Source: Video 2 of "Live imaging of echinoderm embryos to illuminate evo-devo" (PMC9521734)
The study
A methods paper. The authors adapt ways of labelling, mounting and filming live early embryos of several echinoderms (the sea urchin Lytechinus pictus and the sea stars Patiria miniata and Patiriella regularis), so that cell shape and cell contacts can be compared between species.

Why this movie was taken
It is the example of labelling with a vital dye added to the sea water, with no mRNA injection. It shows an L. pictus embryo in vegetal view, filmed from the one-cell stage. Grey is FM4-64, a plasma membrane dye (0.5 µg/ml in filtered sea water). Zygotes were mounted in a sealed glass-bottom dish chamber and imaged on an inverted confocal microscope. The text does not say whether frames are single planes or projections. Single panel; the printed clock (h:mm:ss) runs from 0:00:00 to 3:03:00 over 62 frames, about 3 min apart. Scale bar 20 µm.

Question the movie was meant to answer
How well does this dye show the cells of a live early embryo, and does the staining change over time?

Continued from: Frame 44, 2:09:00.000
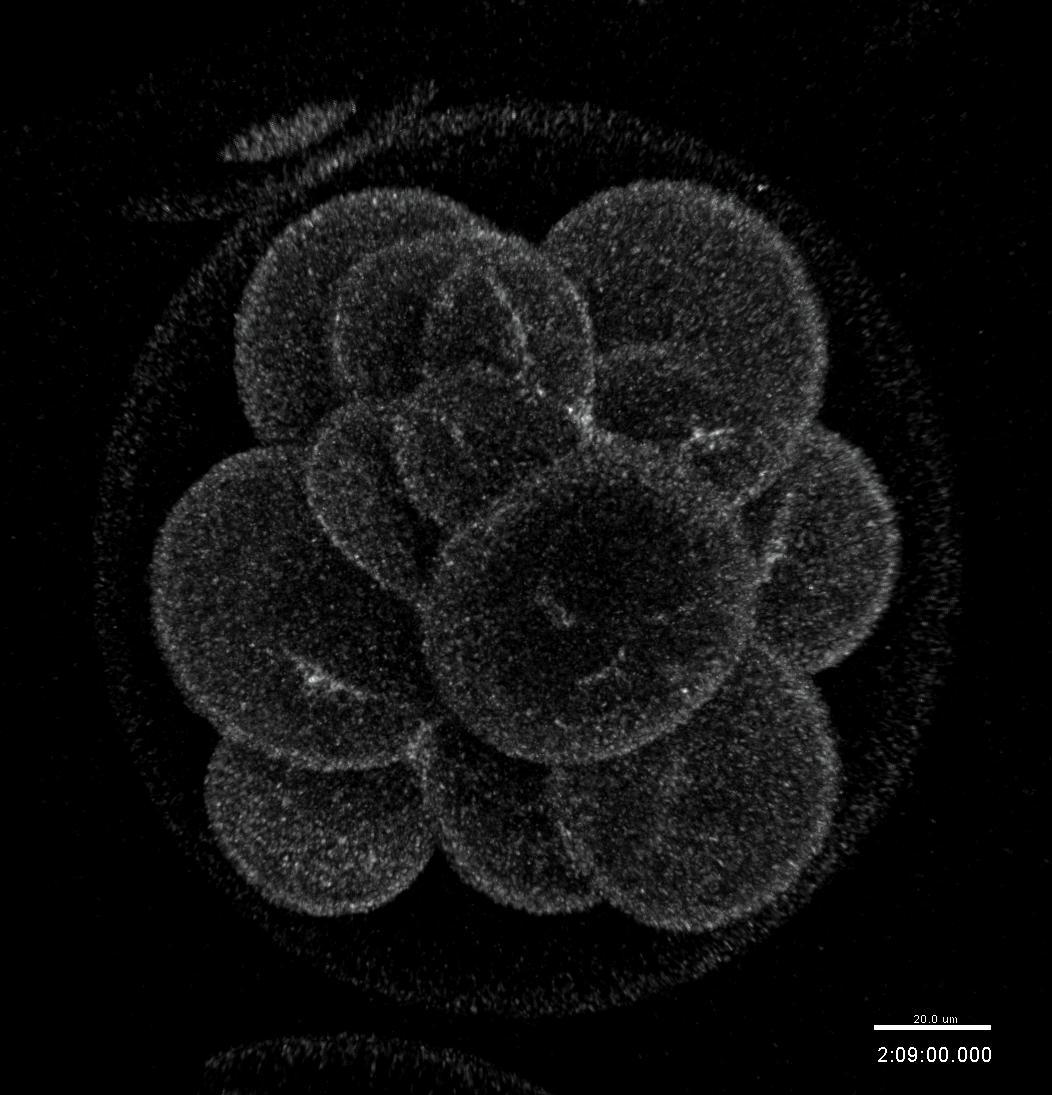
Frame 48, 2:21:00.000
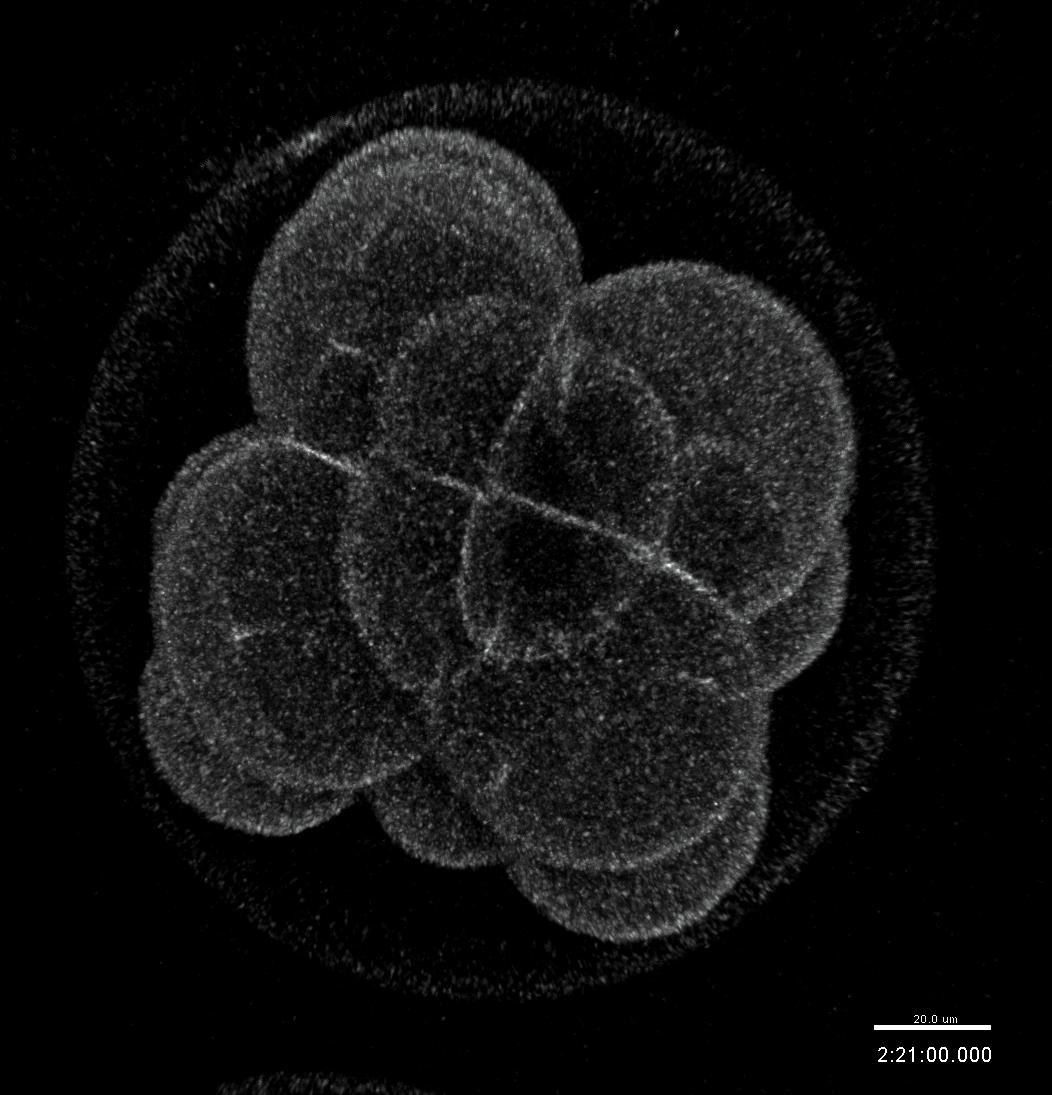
The sixteen-cell embryo enters its interphase tightening while rolling back, bringing the four micromeres near the centre of view again. Relative to the envelope, the micromere cluster and nearest macromere both shift about 20 µm the same way. The deeper mesomeres move less, or oppositely, and slip partly beneath the macromeres, so this again looks like whole-embryo turning. Between 2:18 and 2:21 the embryo also swivels roughly 10° in view.

The loosely joined macromeres flatten together, and a nearly straight boundary about 90 µm long emerges, with two micromeres and two macromeres on each side. It probably retains the plane of first or second cleavage, straightened by spreading adhesion and cortical relaxation. FM4-64 brightens along it most at 2:21, as the turn brings paired membranes edge-on.

Bright flecks within the macromeres sharpen into short lines, strengthening the case for hidden contacts over gathered membrane. No new division is evident about 21–24 minutes after fourth cleavage, so the round dark areas inside macromeres are probably overlaps or contacts with deeper cells.

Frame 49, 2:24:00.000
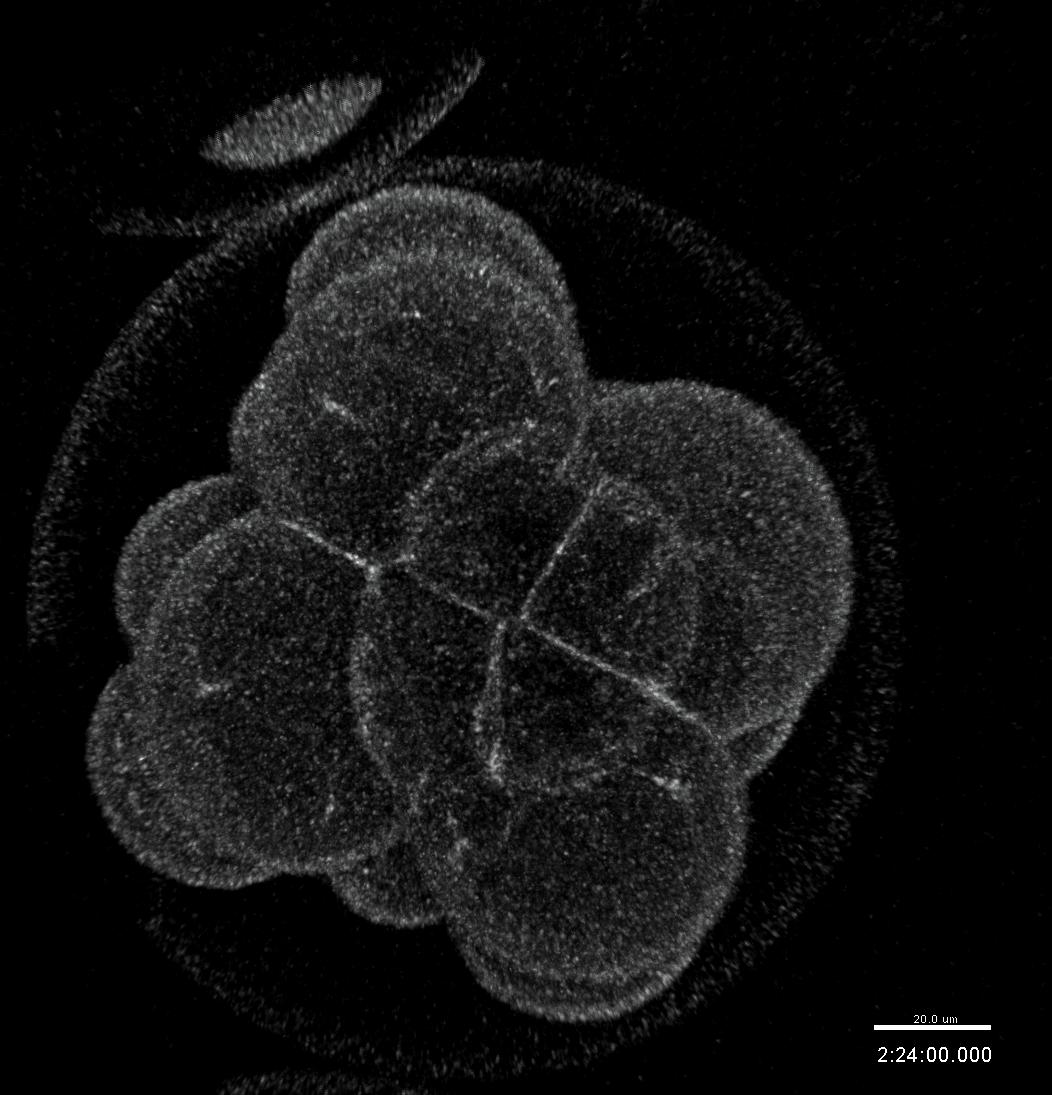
The sixteen-cell embryo keeps rolling, and its whole envelope is also displaced, without any new cleavage. The envelope moves about 12 µm. The neighbour whose envelope was already touching it now shows a larger section, so it has probably shifted in depth or been pushed too. A second neighbour, on the opposite side, stays put, so stage drift is unlikely; jostling or fluid flow is probable. The micromere cluster moves roughly 15 µm relative to the envelope, carrying the vegetal pole past its centre. Mesomeres emerge behind the macromeres on the side the pole has left and mostly disappear on the other, as a turn predicts.

The micromeres now meet in a clear cross at the pole, with thin, nearly continuous FM4-64 lines between them. Adhesion may be tightening these contacts, but the turn alone could bring them edge-on. About six mesomeres can now be distinguished, so roughly fourteen outlines support sixteen cells. Short bright lines persist inside the macromeres without becoming furrows. At about 24–27 minutes after fourth cleavage, the next division should be near.

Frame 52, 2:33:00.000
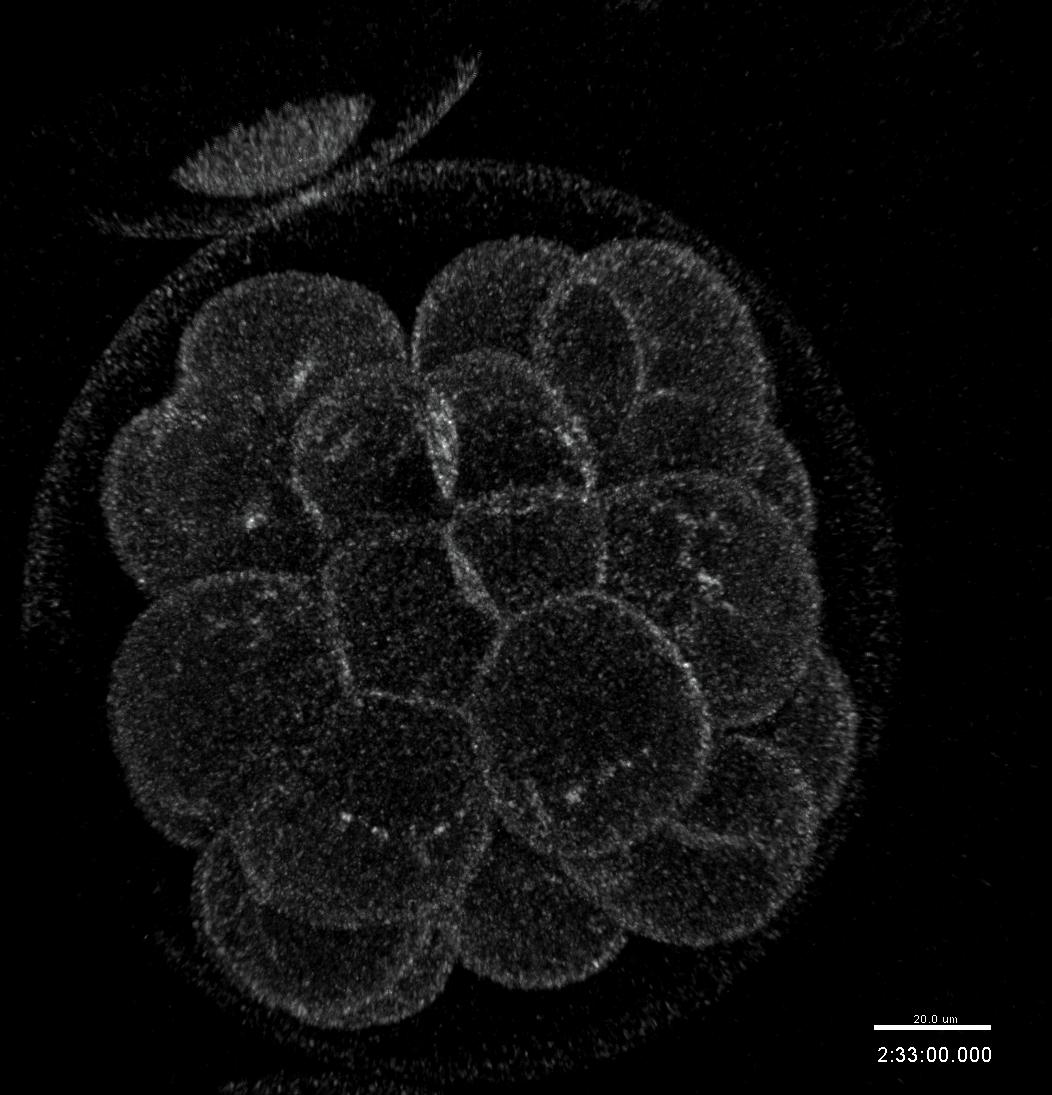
The macromeres complete fifth cleavage, about 30–33 minutes after the fourth. At 2:27 they are still single and broadly in contact. By 2:30 they look rounder with gaps opening between them, and the long straight boundary fades: the premitotic loosening seen in earlier cycles. By 2:33 about eight cells, roughly 38–47 µm across, ring the pole. Halving a 56 µm macromere predicts about 45 µm, so each probably split equally. Side-by-side pairs fit the meridional division known in sea urchins.

The four micromeres also round up by 2:30 but remain four, about 25–30 µm across, at 2:33. In other sea urchins, micromeres cycle more slowly and next divide unequally; this fits such a lag, though only three minutes or less have passed. Lens-shaped FM4-64 patches between them are probably contacts seen obliquely.

The pole shifts about 20 µm in the last interval inside a nearly still envelope, so the embryo has probably rolled again. Deeper cells overlap too much to confirm mesomere division or 28 cells.

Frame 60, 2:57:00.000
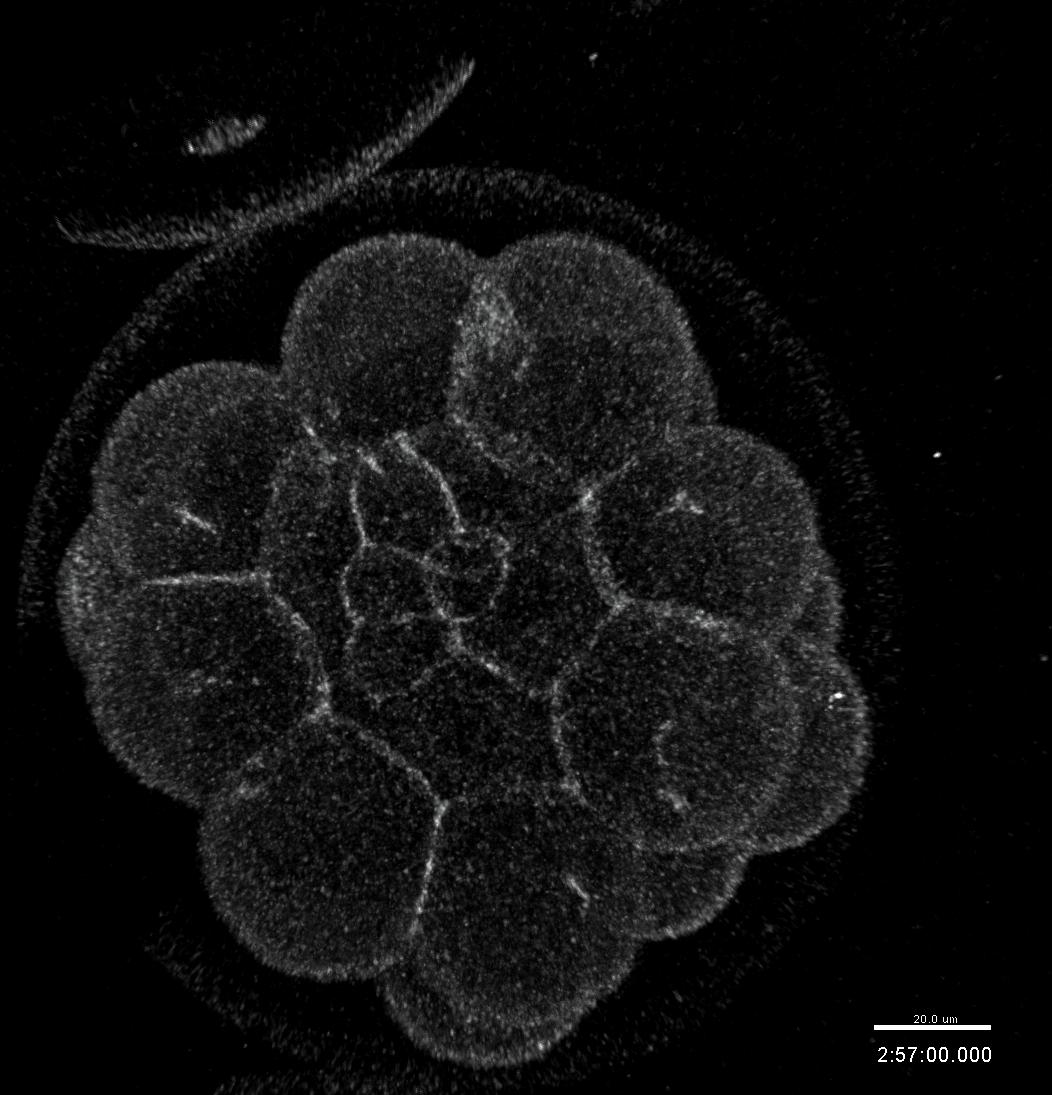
The four micromeres divide unequally at their own fifth cleavage, leaving small micromeres clustered at the vegetal pole with larger sisters around them. New boundaries appear in the micromere cluster and one small cell is already enclosed by 2:36; several small cells are distinct by 2:39, so this division follows the macromeres' by no more than about six minutes. This strengthens the case for a modest micromere lag. Three small daughters measure about 12–15 µm across; a fourth looks larger and less completely outlined, perhaps because it is tilted. From a 27 µm parent, each of the three would take roughly an eighth of the volume. In other sea urchins, this division separates the skeleton-making lineage from the germ-cell lineage [PMC6706577].

The eight macromere daughters form a full ring and flatten together, while the large micromeres spread into a tight mosaic. FM4-64 sharpens along these contacts, without an obvious build-up of internal puncta. The pole drifts about 15 µm toward centre over this interval, inside a nearly still envelope: another slow roll. No sixth cleavage is evident.

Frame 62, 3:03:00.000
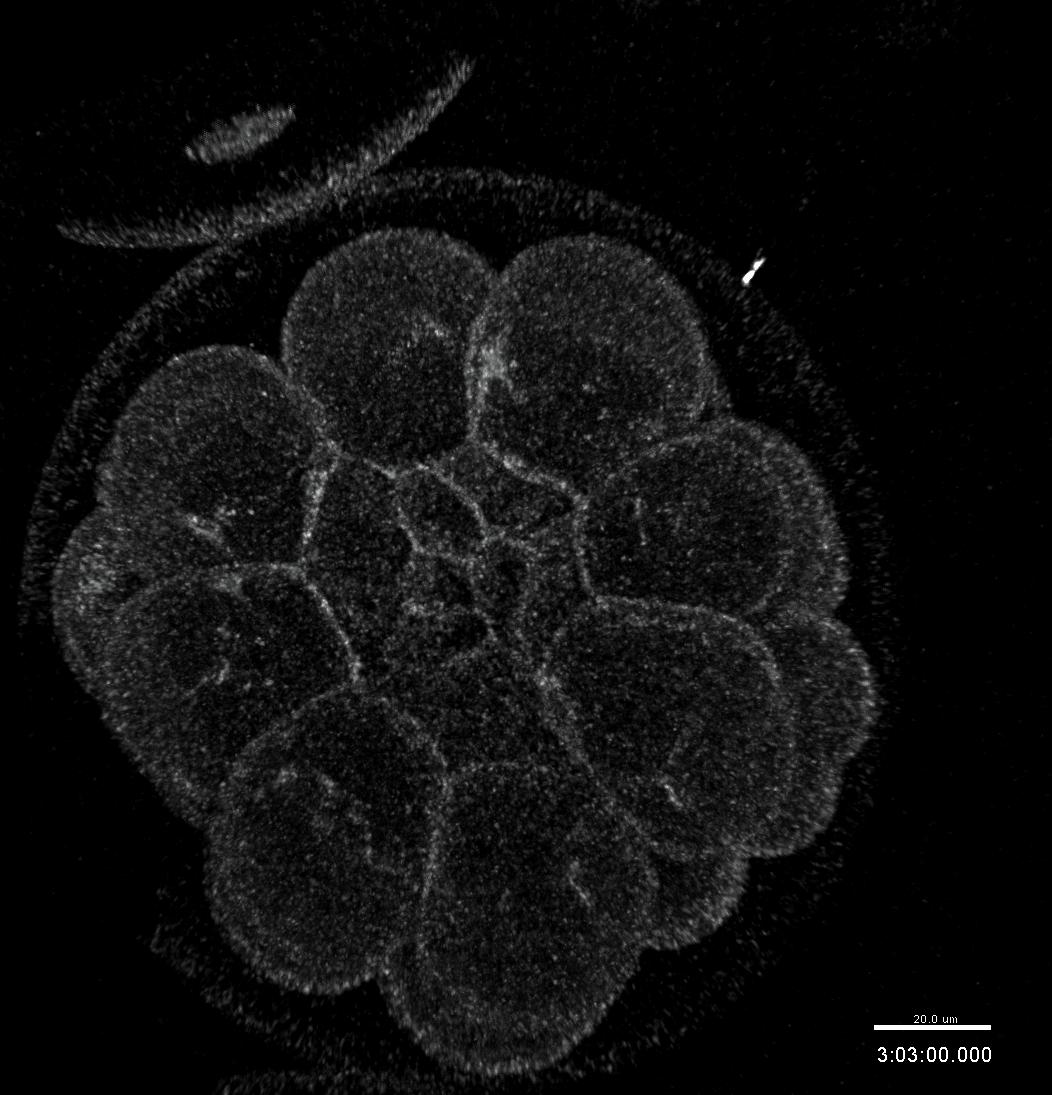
The eight macromere daughters probably enter their next mitosis, about 30 minutes after fifth cleavage. Little changes by 3:00, but by 3:03 they bulge over the pole and several lengthen toward it; two nearer the envelope go from about 36 to 42 µm and 44 to 51 µm. A nearly straight contact becomes a curved, overlapping outline, and FM4-64 weakens along other contacts: the familiar premitotic rounding. In sea urchins, sixth cleavage separates veg1 from veg2 along the animal-vegetal axis, so early spindle-driven elongation is possible, but no furrow shows and a slight tilt could contribute.

The micromere territory narrows from about 56 to 47 µm, probably because the rounding neighbours crowd or overlap it. Its four small micromeres shift roughly 6 µm and lose their crisp, rounded outlines, through squeezing or a focus change.

FM4-64 still outlines cells after three hours, with scattered internal flecks but no clear endocytic build-up. Contact brightness varies with cell cycle and orientation, so it is a poor measure of dye retention.

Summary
The embryo divides without growing: spindles position actomyosin rings, and a nearly synchronous clock runs at about 30 minutes per cycle. The zygote furrows by 0:30, and two similar blastomeres are pressed together most broadly near 0:45. Second cleavage follows by 1:03. The third, inferred from stacked cells because no furrow is seen, gives about eight cells by 1:33. At 2:00 the vegetal cells divide unequally into macromeres and micromeres, identifying the facing pole. About fourteen outlines by 2:24 support sixteen cells. The macromeres divide equally by 2:33. The micromeres divide unequally slightly later (boundaries from 2:36, several distinct small cells by 2:39). In other sea urchins, large micromeres build the skeleton and small ones become primordial germ cells [PMC6706577].

Blastomeres round and loosen before cleavage, then spread against neighbours in interphase. By 3:03 the eight macromere daughters are probably rounding again, without visible furrows. The embryo also repeatedly rolls inside its fertilization envelope.

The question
The movie answers this partly. FM4-64 shows cells well enough to follow cleavage for three hours, including contacts at 1:33 and 2:21 and the micromere mosaic at 2:57. It is weaker for tilted or deep membranes: the two-cell boundary is faint at 0:57, and overlapping tiers prevent a full count.

Staining does change, in three ways. First, the zygote's speckled face loses about half its signal by 0:27, while its rim loses only about 15% and the envelope roughly doubles. Second, the mean signal over the cells then dips around each cleavage (about 1:00, 1:30, 2:03 and 2:36) and recovers between them. Third, the recovered level slips by about a third, from 0:51 to 2:51. The brightest contacts do not fade in step, and no clear endocytic build-up appears. Bleaching, turnover, dye uptake, depth, orientation and cell shape cannot be separated in one embryo with unknown optical planes and imaging settings.

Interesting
1. Contacts tighten and loosen with each cycle: the two-cell contact spreads by 0:45 and shortens by 0:54, and the polar gap opens at 1:30–1:33, nearly closes by 1:42, then reopens slightly before fourth cleavage. FM4-64 signal dips in the same phase. In a companion sea urchin embryo with labelled membranes and chromatin (Video 3), ring cells flatten together with interphase nuclei and bulge over the micromeres when chromosomes are condensed, so the link to mitosis is fairly secure. Whether tension or adhesion drives it is not. Contact angles and myosin reporters could be tracked in 3D while altering calcium, cadherin or Cdk1.

2. The embryo rolls, notably after second and fourth cleavage (1:06–1:21, 2:03–2:09). Rounding daughters may shift its balance before new contacts settle it; neighbouring embryos may also jostle it, as at 2:24. Rolling is likely; its cause is a guess. Tracking beads on the envelope and nuclei in 3D, with and without envelopes or with cleavage blocked, would test this.

3. Short bright lines persist inside macromere outlines at 2:21, and similar ones mark their daughters at 3:03, without becoming furrows. Video 3 shows similar short lines with its membrane label, so they need not be endocytosed dye. Contacts with deeper cells are most likely, but folded membrane or division remnants are possible. Confidence is moderate; z-stacks with membrane and midbody markers would distinguish them.

